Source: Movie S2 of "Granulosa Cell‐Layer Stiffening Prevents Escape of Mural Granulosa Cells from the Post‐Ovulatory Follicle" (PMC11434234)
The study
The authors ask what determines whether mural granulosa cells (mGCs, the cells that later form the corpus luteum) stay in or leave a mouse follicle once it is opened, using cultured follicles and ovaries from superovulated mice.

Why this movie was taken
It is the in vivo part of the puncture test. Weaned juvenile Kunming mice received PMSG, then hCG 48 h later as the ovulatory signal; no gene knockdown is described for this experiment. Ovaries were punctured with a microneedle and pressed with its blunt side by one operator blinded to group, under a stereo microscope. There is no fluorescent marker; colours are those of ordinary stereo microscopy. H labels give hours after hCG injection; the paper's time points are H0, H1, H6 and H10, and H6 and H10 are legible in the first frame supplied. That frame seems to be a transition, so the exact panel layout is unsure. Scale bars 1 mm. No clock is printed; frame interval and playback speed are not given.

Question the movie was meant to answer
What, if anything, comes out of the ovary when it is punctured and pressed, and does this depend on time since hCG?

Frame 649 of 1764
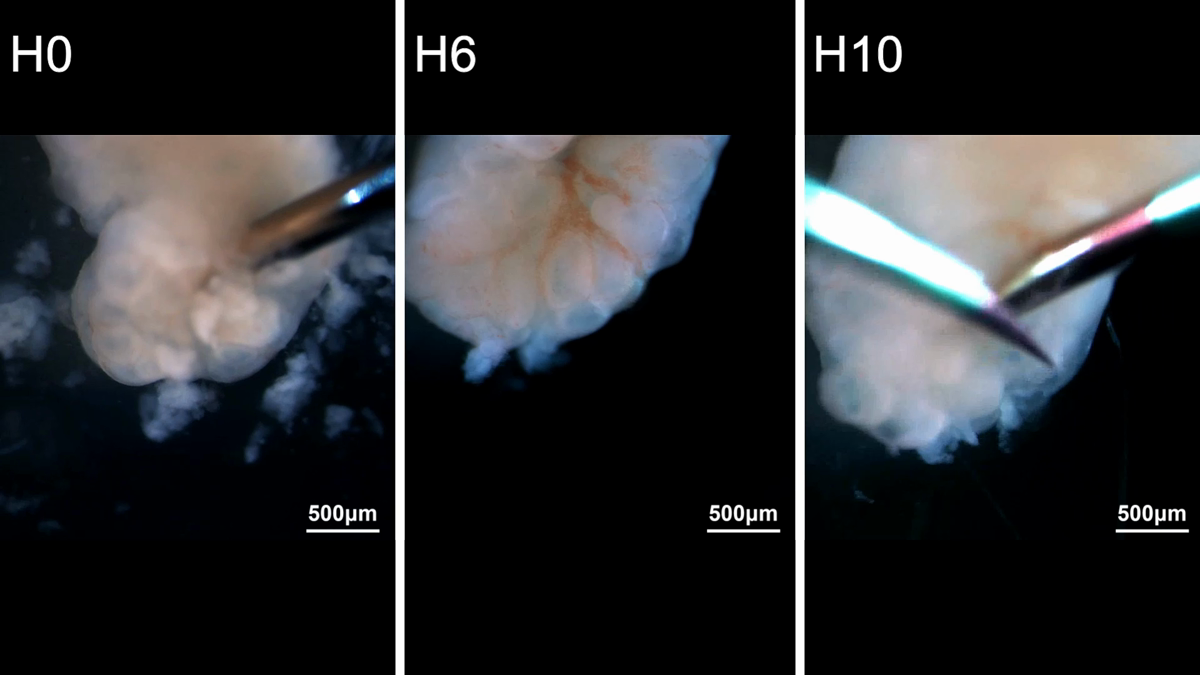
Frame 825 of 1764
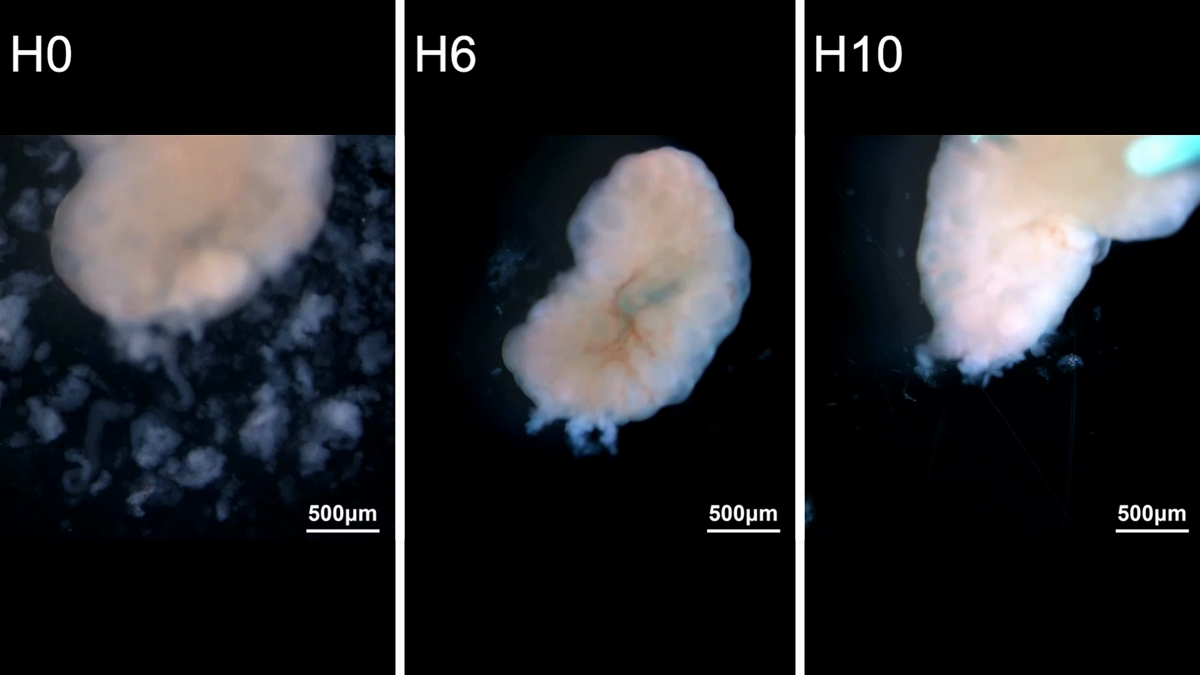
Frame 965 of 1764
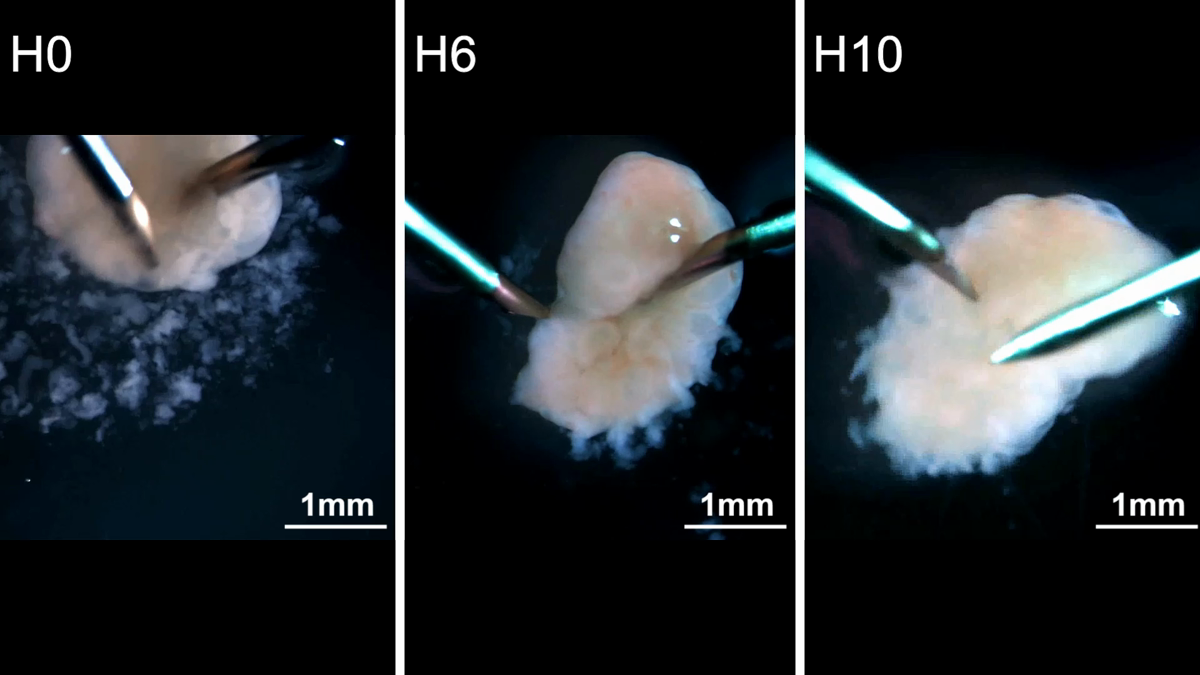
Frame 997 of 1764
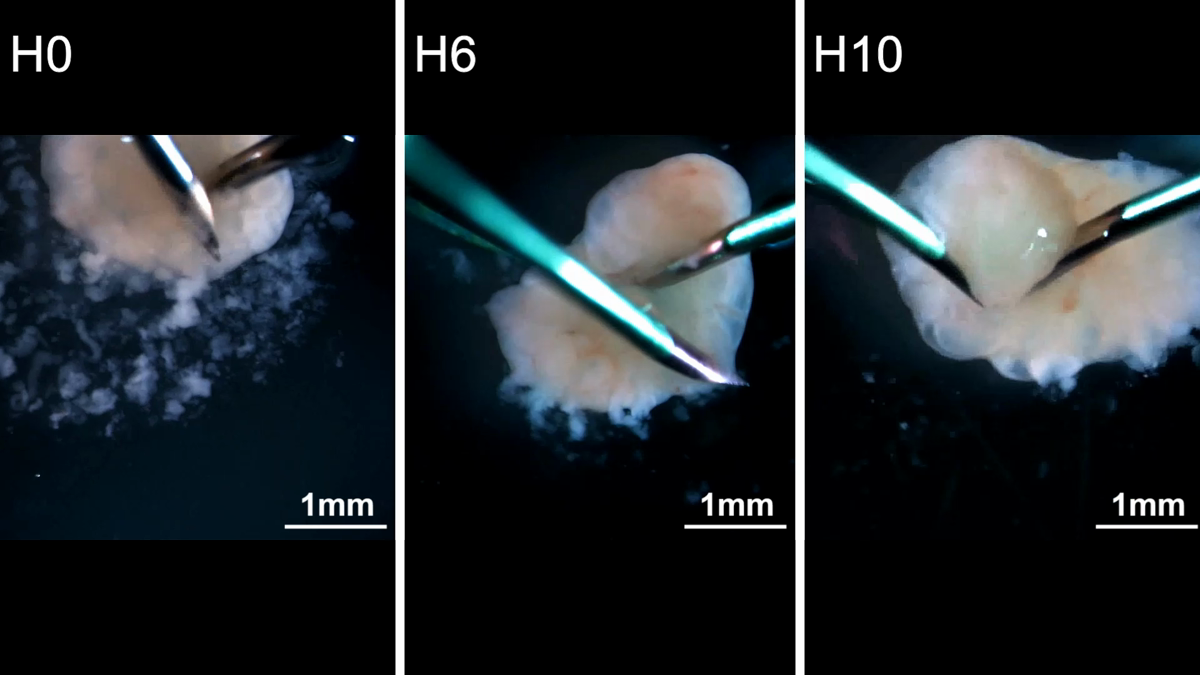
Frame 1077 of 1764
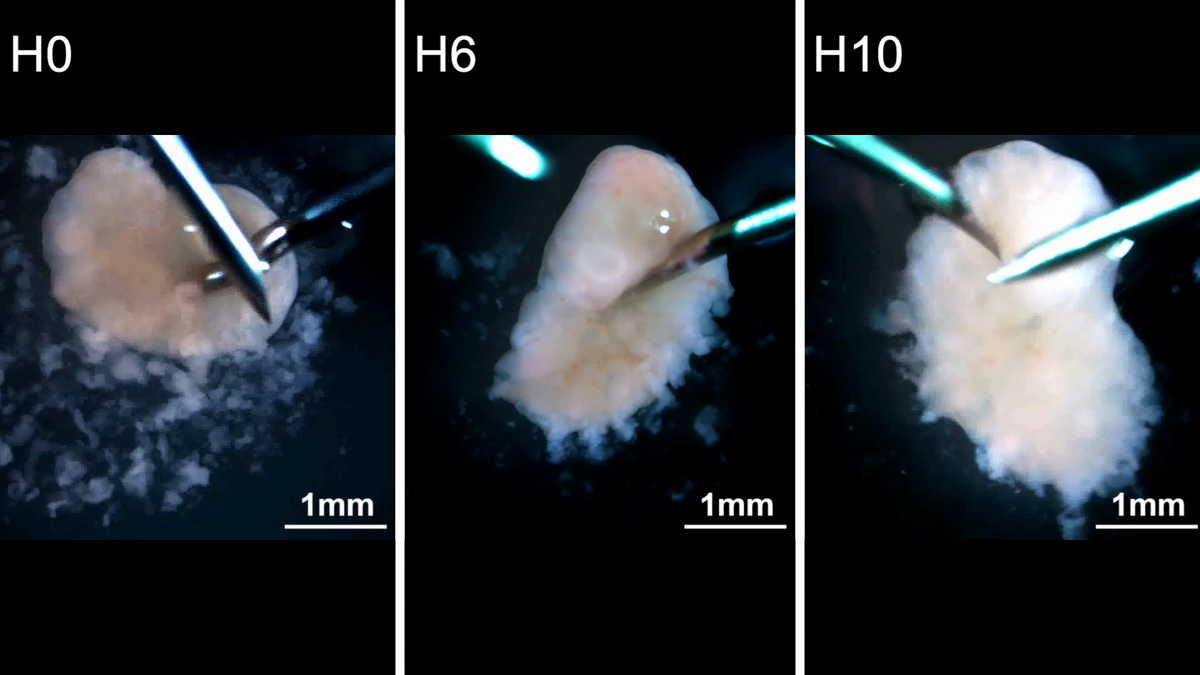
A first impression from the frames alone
The retained mGC layer appears to herniate and jam in the opening, forming a plug at each follicle instead of staying flat on the wall. Seen: when H6 and H10 domes give way, pale tissue protrudes outward as short, discrete tufts spaced roughly like the former follicles. The tufts persist for hundreds of frames, including after the tools are gone. A layer held only by firm adhesion along its whole wall might instead fold inward as fluid leaves, with little protruding. Inference: the layer may be partly everted and stuck in the hole, so retention could depend on layer stiffness and cohesion relative to opening size as well as on basement-membrane grip. That raises a further question: if the mGC layer can plug an opening, the oocyte and cumulus must leave before the plug forms or through a larger gap. The caption 'trapped' fits, but this geometry is not demonstrated in the movie.

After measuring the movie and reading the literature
Follicle lining sticks partly out of punctured follicles
Six hours after the ovulation signal, a punctured and pressed mouse follicle pushes out a short tuft of tissue that stays attached, which the paper itself labels as mural granulosa cells that protrude partially and explains as a stiffened layer that cannot pass a narrow opening.

What the plug idea needs, a section through the hole and a test of hole size, cannot be done on these movies. Eversion, jamming and sealing are therefore untested.

What is seen is simpler. Six hours after hCG, 3 of 3 domes watched close up in one ovary gave a tuft that stayed attached. The first is intact at frame 463 and stretched on the needle at 469; a second press pushes out a solid tuft at 475-484. The second follows by 610 and the third between 790 and 802. The first tuft measures about 100 µm at 487-490, and up to 155 µm is measured at 808, with no tuft at 415. Part of the apparent persistence is annotation freezes.

At H10 the count is 0 of 3. Two domes each release a free clump and leave a torn rim, one with a gap that looks open; the third leaves a dark pocket and ragged strips, although the silhouette measure marks projections there. At H0 blobs also sit briefly at the margin.

Isolated follicles agree at H6: attached tufts in Movie 1 H6 and in the controls of Movies 4 and 6, while the Movie 1 H10 follicle shows only wisps. Two results go against jamming as a general cause. In Movie 7, where rupture is spontaneous, the control layer does not protrude and the knockdown layer does. In Movie 4 the VCL-knockdown layer leaves as a long, coherent ribbon, so cohesion alone does not hold it.

The best explanation is that pressing drives part of a stiffened layer through the hole while the remainder tethers it. Wall adhesion and the rim of the hole cannot be told apart from surface views.

The paper already has this. Figure 1B labels the H6 and H10 tufts 'mGCs that protrude partially', Figure 3C outlines them in three controls, and Figure 5 shows similar fringed follicles. The Discussion says the cumulus complex deforms to pass an opening smaller than itself, while the stiffened layer lacks flexibility, 'obstructing exit through the narrow opening'. That is the reader's proposal on stiffness and opening size, and it answers how the oocyte leaves. Only the word 'plug' is new, and the evidence leans against it. The finding is real at H6, overstated at H10, and already in the source.

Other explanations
1. Tethering by wall adhesion with no true jamming (about 45%; compatible with the best explanation). For: knockdown of the adhesion proteins turns the attached tuft into a free cloud (VCL+TLN1, a check control against a check knockdown) or a coherent ribbon (VCL). Against: nothing here separates it from a loss of layer rigidity.
2. Torn follicle wall, theca or surface epithelium (about 20% at H6, 50% at H10). For: ragged H10 rims and a visible gap; the needle drags the wall outward (frame 469). Against at H6: the solid tuft comes on a later press, and isolated follicles show it too.
3. Cumulus-oocyte complex or its matrix (about 15% for H6 tufts; about 50% for the free H10 clumps). For: one free clump at 2 of 3 H10 domes; ovulated COCs stay by the hole in the Movie 7 control. Against: no oocyte resolved.
4. Operator or editing artefact (about 10%). Pressing and hole size are uncontrolled and clips are cut, but the tufts form within short, closely spaced views.

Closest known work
Nearest: PMC11434234 (source, opened): same tufts, same label, same stiffness-against-opening hypothesis, same answer to how the COC leaves. Left as new: only the untested idea of an everted layer that seals its hole.
PMC11567896 (opened at passages): live imaging of ovulation in isolated mouse follicles; a stigma forms, the wall ruptures, and the authors suggest the cumulus mass leaves rapidly as pressure is released. No puncture and no mGC plug in the passages read.
PMC13271095 (opened, search terms only): LH-induced movement of mural cells imaged with GFP; the passage returned has nothing on herniation.
PMC12744267 and PMC11500180 (abstract openings only): pressure and wall stress before rupture; ruptured and unruptured sides of the wall. Neither opening describes a plug.

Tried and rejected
End-point tuft count by silhouette opening: threshold-dependent, failed on the H0 debris field. Silhouette tracking of tufts: tools overlap the ovary, and it drops out at 517 and 640 and misses the second tuft; counts were made by eye instead. Treating H10 fringes as the same structure as H6 tufts: rejected on close view. Searches for herniation, eversion or infolding of the granulosa layer found no closer paper; they cover only openly licensed titles and abstracts.

